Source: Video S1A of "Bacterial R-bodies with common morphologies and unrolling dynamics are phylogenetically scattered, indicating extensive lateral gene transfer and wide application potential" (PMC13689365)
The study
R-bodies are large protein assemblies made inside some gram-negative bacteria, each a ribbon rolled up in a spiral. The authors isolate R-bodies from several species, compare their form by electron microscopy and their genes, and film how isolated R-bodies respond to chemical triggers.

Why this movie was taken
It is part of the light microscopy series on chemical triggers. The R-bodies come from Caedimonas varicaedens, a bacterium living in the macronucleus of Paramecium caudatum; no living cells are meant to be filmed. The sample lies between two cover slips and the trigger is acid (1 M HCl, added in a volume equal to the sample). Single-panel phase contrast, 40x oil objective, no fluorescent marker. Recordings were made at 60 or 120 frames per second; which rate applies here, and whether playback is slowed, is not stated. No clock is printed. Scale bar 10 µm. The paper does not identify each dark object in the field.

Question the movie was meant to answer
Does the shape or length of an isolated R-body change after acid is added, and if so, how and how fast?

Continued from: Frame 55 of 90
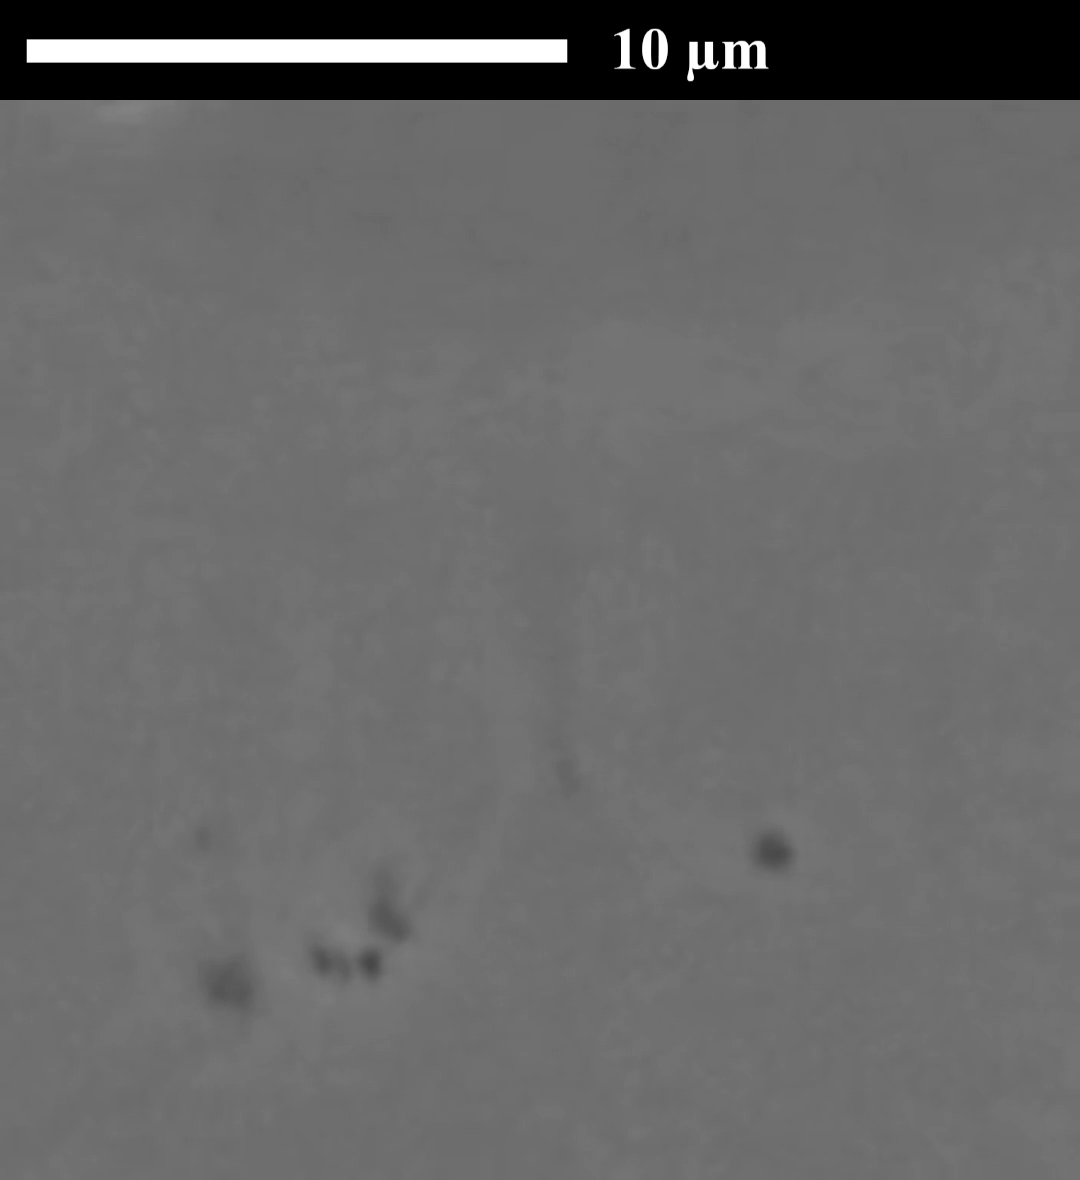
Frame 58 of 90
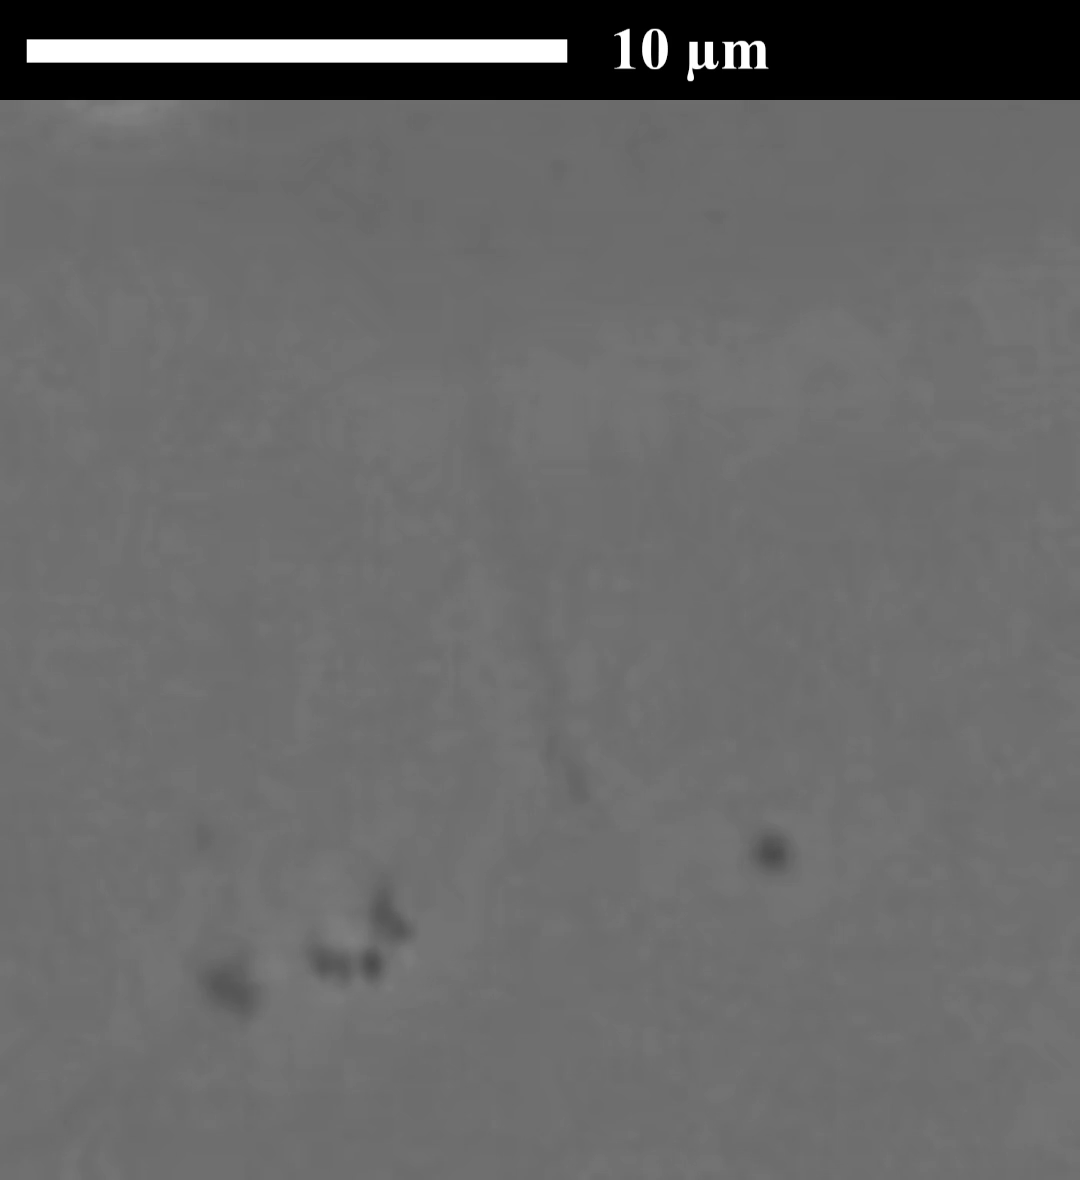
The R-body now looks almost fully unrolled, with the last of its coil being drawn into the extension. Over the first frame the pale remnant changes from a blunt spot into a narrow, slanted segment about 1 µm long, while its outer end shifts only about 0.2 µm over the whole interval. This fits the last turns stretching out lengthwise better than a coil merely turning edge-on, and strengthens the case that the core emptied.

The segment first meets the extension at a kink. The extension swings about 10° over these three frames, in the direction of the swing that came with the collapse, and comes into better line with the segment, so the whole becomes straighter. A springy tube could do this as bending strain relaxes.

The extension can now be traced faintly for roughly 7 µm, against about 5 µm before the core collapsed. The released ribbon has therefore probably added length, but the tip was too faint meanwhile to time that gain, and the tube's tilt may affect it. The neighbouring particle remains compact. Inner-turn versus outer-turn release is still unresolved.

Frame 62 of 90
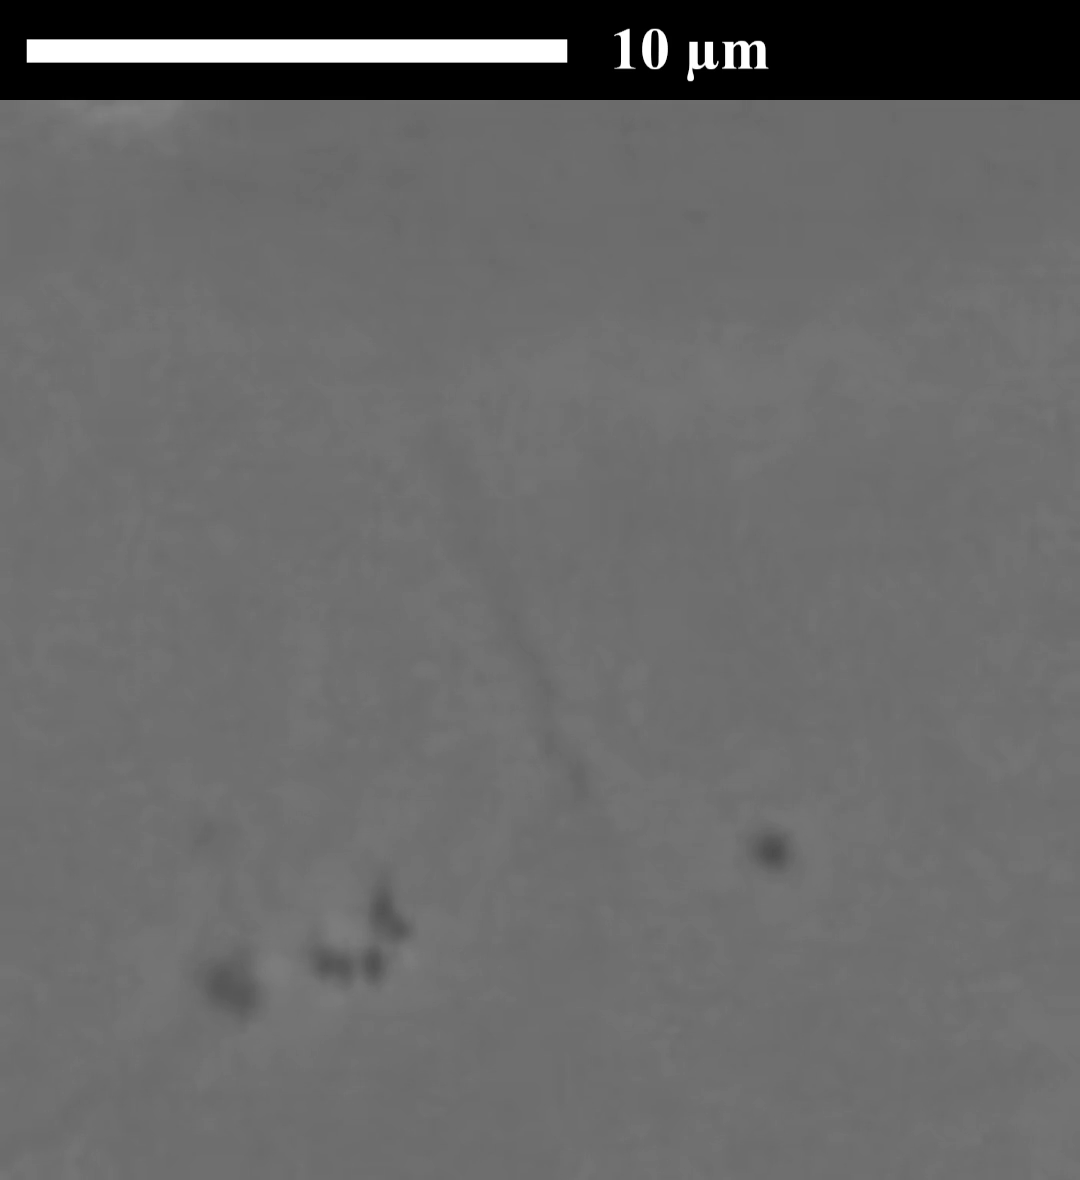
The R-body now seems to have finished most of its unrolling, and the long tube is reorienting rather than growing. Its former core end stays within about 0.1 µm of the same place over these four frames, while the far part swings by roughly 8° in total, in several small steps. All of them continue the direction of the turning that began when the core collapsed, about 25° so far. Brownian rotation of a free rod this long would be smaller over such a time and would have no preferred direction, so relaxing bending strain or the last of the stroke probably drives much of it. The still near end may be touching the glass and acting as a pivot.

The tube remains traceable for about 7 µm, with no measurable gain. Its shaft lines up better with the short end segment, although a slight kink persists there, perhaps a few turns not fully opened or a local bend. That segment is still a little denser than the shaft, so complete unrolling is not shown. The neighbouring particle remains compact.

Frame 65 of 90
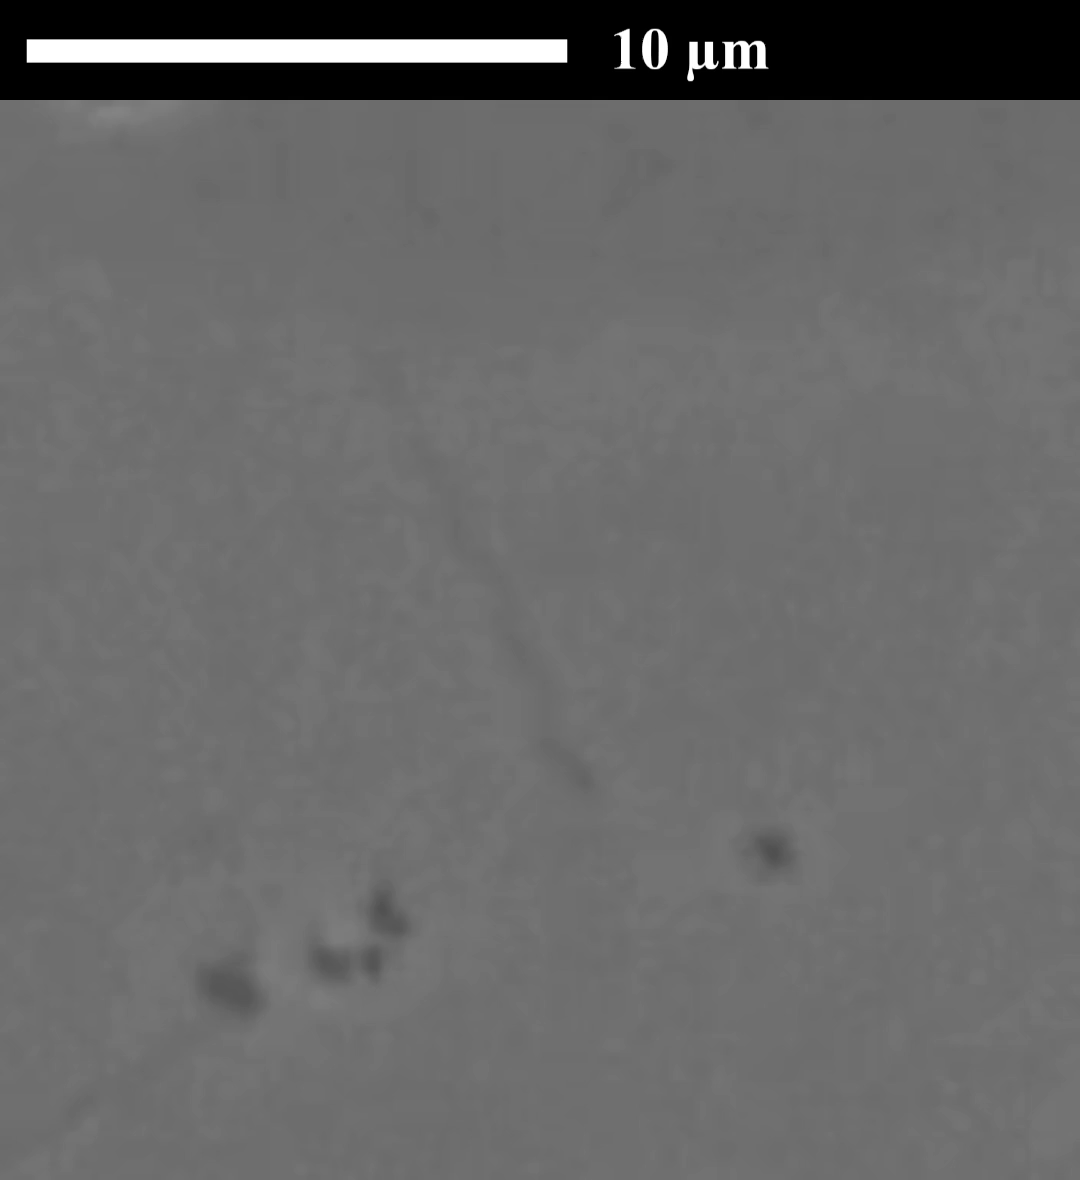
The R-body stays in its long form, and its tube still reorients more than it measurably grows. Over these three frames the far part turns only about 4° around an almost fixed near end, nearly all in the first two, so the swing that followed the collapse is coming to rest.

In the current frame the tube can be traced for about 8 to 9 µm, up from about 7 µm. A late release of ribbon could do this, but the near end moves only about 0.2 µm, and particles across the field change too: the compact neighbour pales and the grains change texture. A shift in focal plane, with sharper image coding, probably reveals a tip that was already there. My earlier 7 µm is therefore best read as a minimum.

The denser end segment now slants more sharply from the shaft, so the kink persists, perhaps as a hinge or incompletely opened turns.

A line also runs from the largest clustered grain. It strengthens in place rather than growing outward, and a very weak trace already lay there before the central coil opened. It is probably a second R-body that was already extended and is now coming into focus, not one unrolling here.

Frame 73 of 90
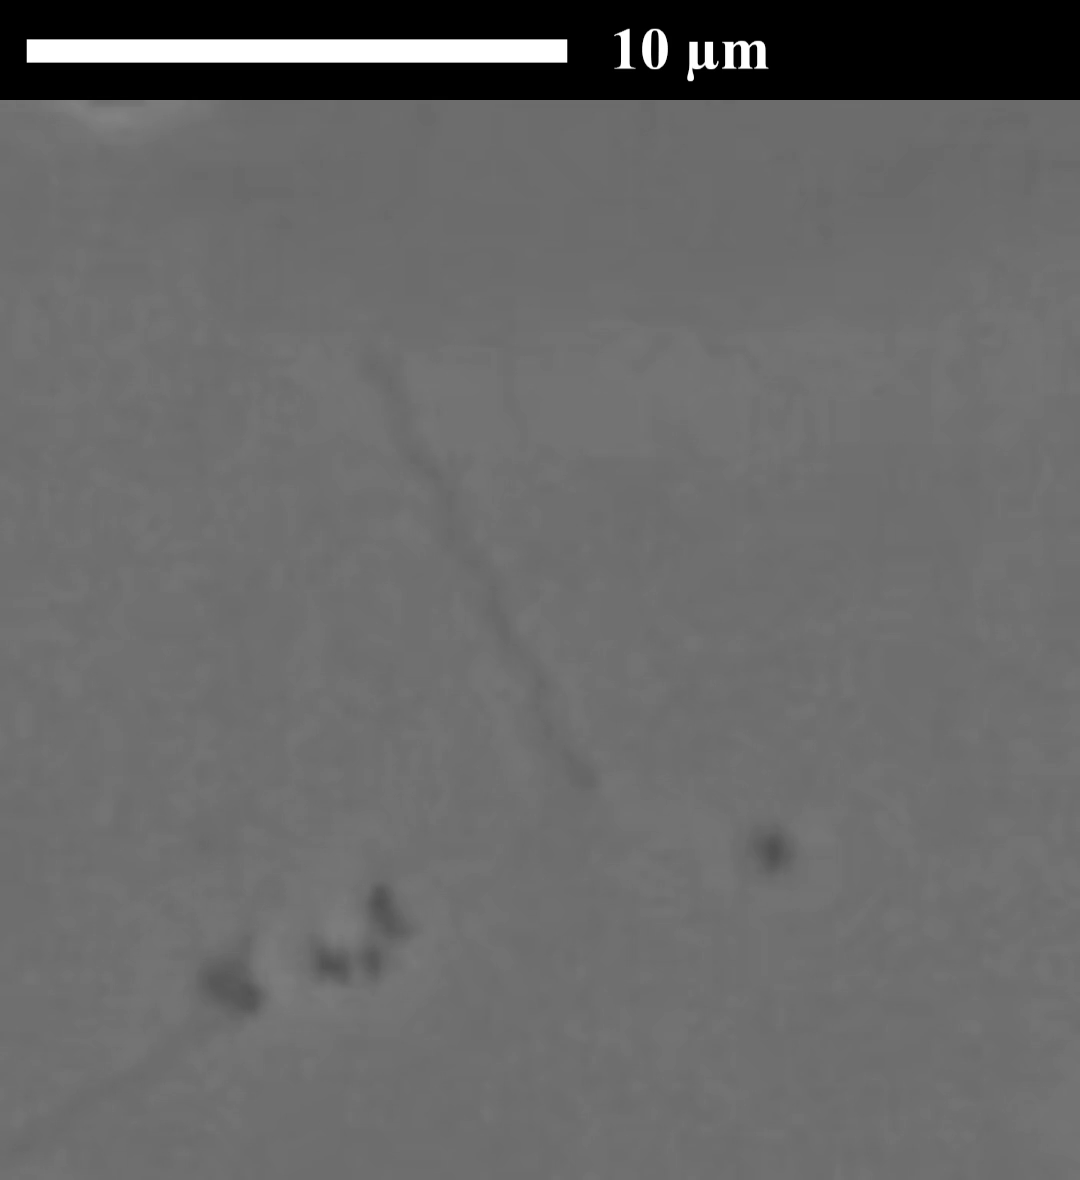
The R-body has probably reached a stable extended state: its tube holds at about 9 µm for these eight frames (roughly 70 to 130 ms if each frame is one recorded frame), with neither further strokes nor any rolling back. The far tip is now clearer yet lies almost where it did, which supports reading the earlier gain from 7 µm as better visibility rather than late ribbon release. The near end stays within about 0.1 µm and the shaft turns only 1 to 2°, so Brownian motion is enough to explain what movement remains.

The denser end segment now lies more in line with the shaft and differs less from it in density. The last turns may have opened, or a springy bend may have relaxed; the gentle waviness of the shaft could be a coiled ribbon, but compression limits that reading.

The line from the largest clustered grain persists as far as the field's edge, as an R-body that was already extended would. The neighbour stays compact but remains paler than before the tube's tip became clear, in keeping with a changed focal plane rather than a response to acid.

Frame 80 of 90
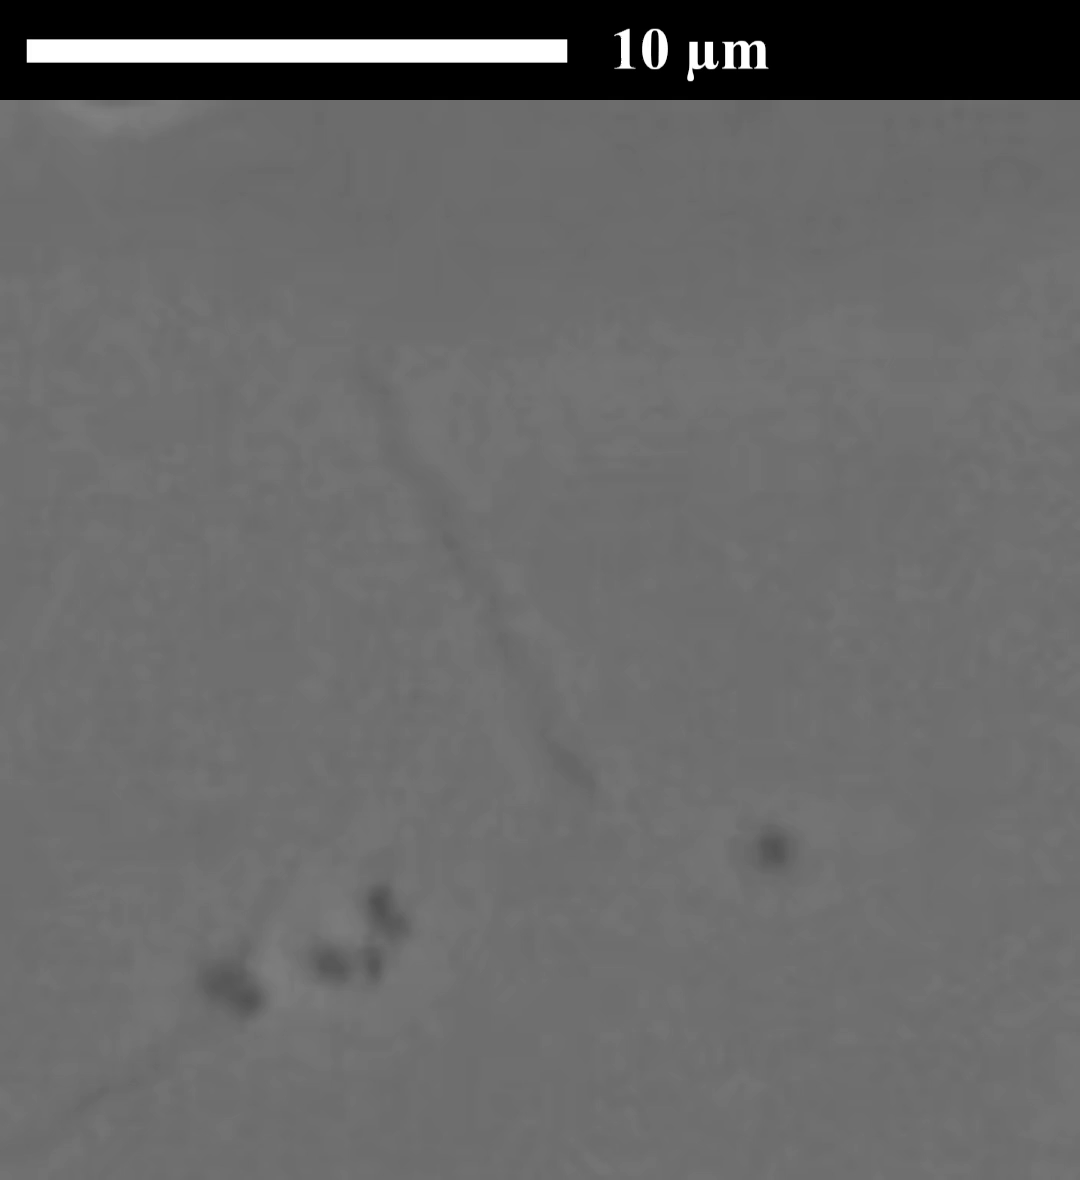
The extended R-body holds its shape: its tube stays about 9 µm long over these seven frames (roughly 60 to 120 ms if each frame is one recorded frame), with no new stroke and no rolling back. Both ends stay within a few tenths of a micrometre and the shaft turns by about 3°, small enough for Brownian motion. The stored strain is probably largely spent. Because the acid presumably remains, the lack of recoiling does not show that the change is irreversible; that would need the pH raised again, the step that rerolls type 51 R-bodies of Caedibacter (PMC3583457).

In the current frame the near end again looks denser and slanted from the shaft, while the shaft's waviness fades. The image texture changes in the same frame, so compression may explain both. This weakens my suggestions that the last turns had opened and that the waviness was coiled ribbon; a short, incompletely opened segment or local hinge may remain. The neighbour stays compact, a little paler still, and the line from the largest grain persists.

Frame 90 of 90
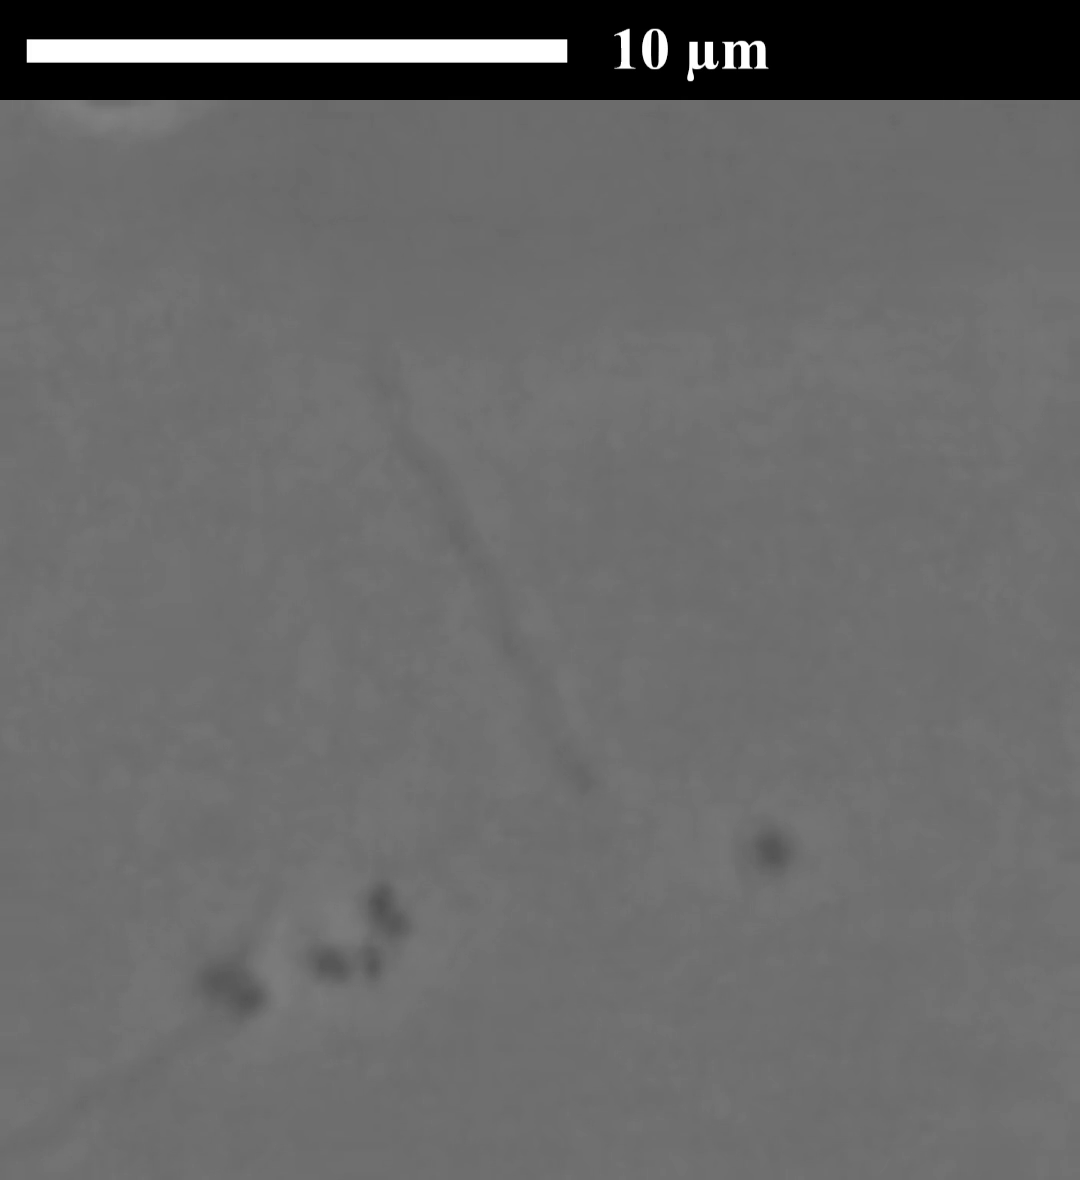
The R-body ends the movie in its long form: its tube stays about 9 µm long over these ten frames (roughly 80 to 170 ms if each frame is one recorded frame), with no new stroke and no recoiling. The shaft turns by only a few degrees and the near end moves 0.1 to 0.2 µm, as Brownian motion would allow. The dense, slanted near end blends back into the shaft, so its comings and goings are better read as tilt or compression than as turns opening and closing.

Overall, a coil about 0.8 µm across became a tube roughly ten times longer. From the first clear extension to the near-emptying of the core took about 30 frames, or 0.25 to 0.5 s if each is one recorded frame and longer if frames were dropped. It went in bursts and pauses, probably as released strain overcame local holds. In the same study's alkali recordings, round particles like this one from the same species also open into tubes of about 9 to 11 µm. That supports calling it an R-body, but base triggers it too, so protonation cannot be the only switch. Which turns left first remains unresolved, as does reversibility. The neighbour never unrolled; it only blurred and paled as the focal plane shifted. It may be unresponsive or not an R-body.

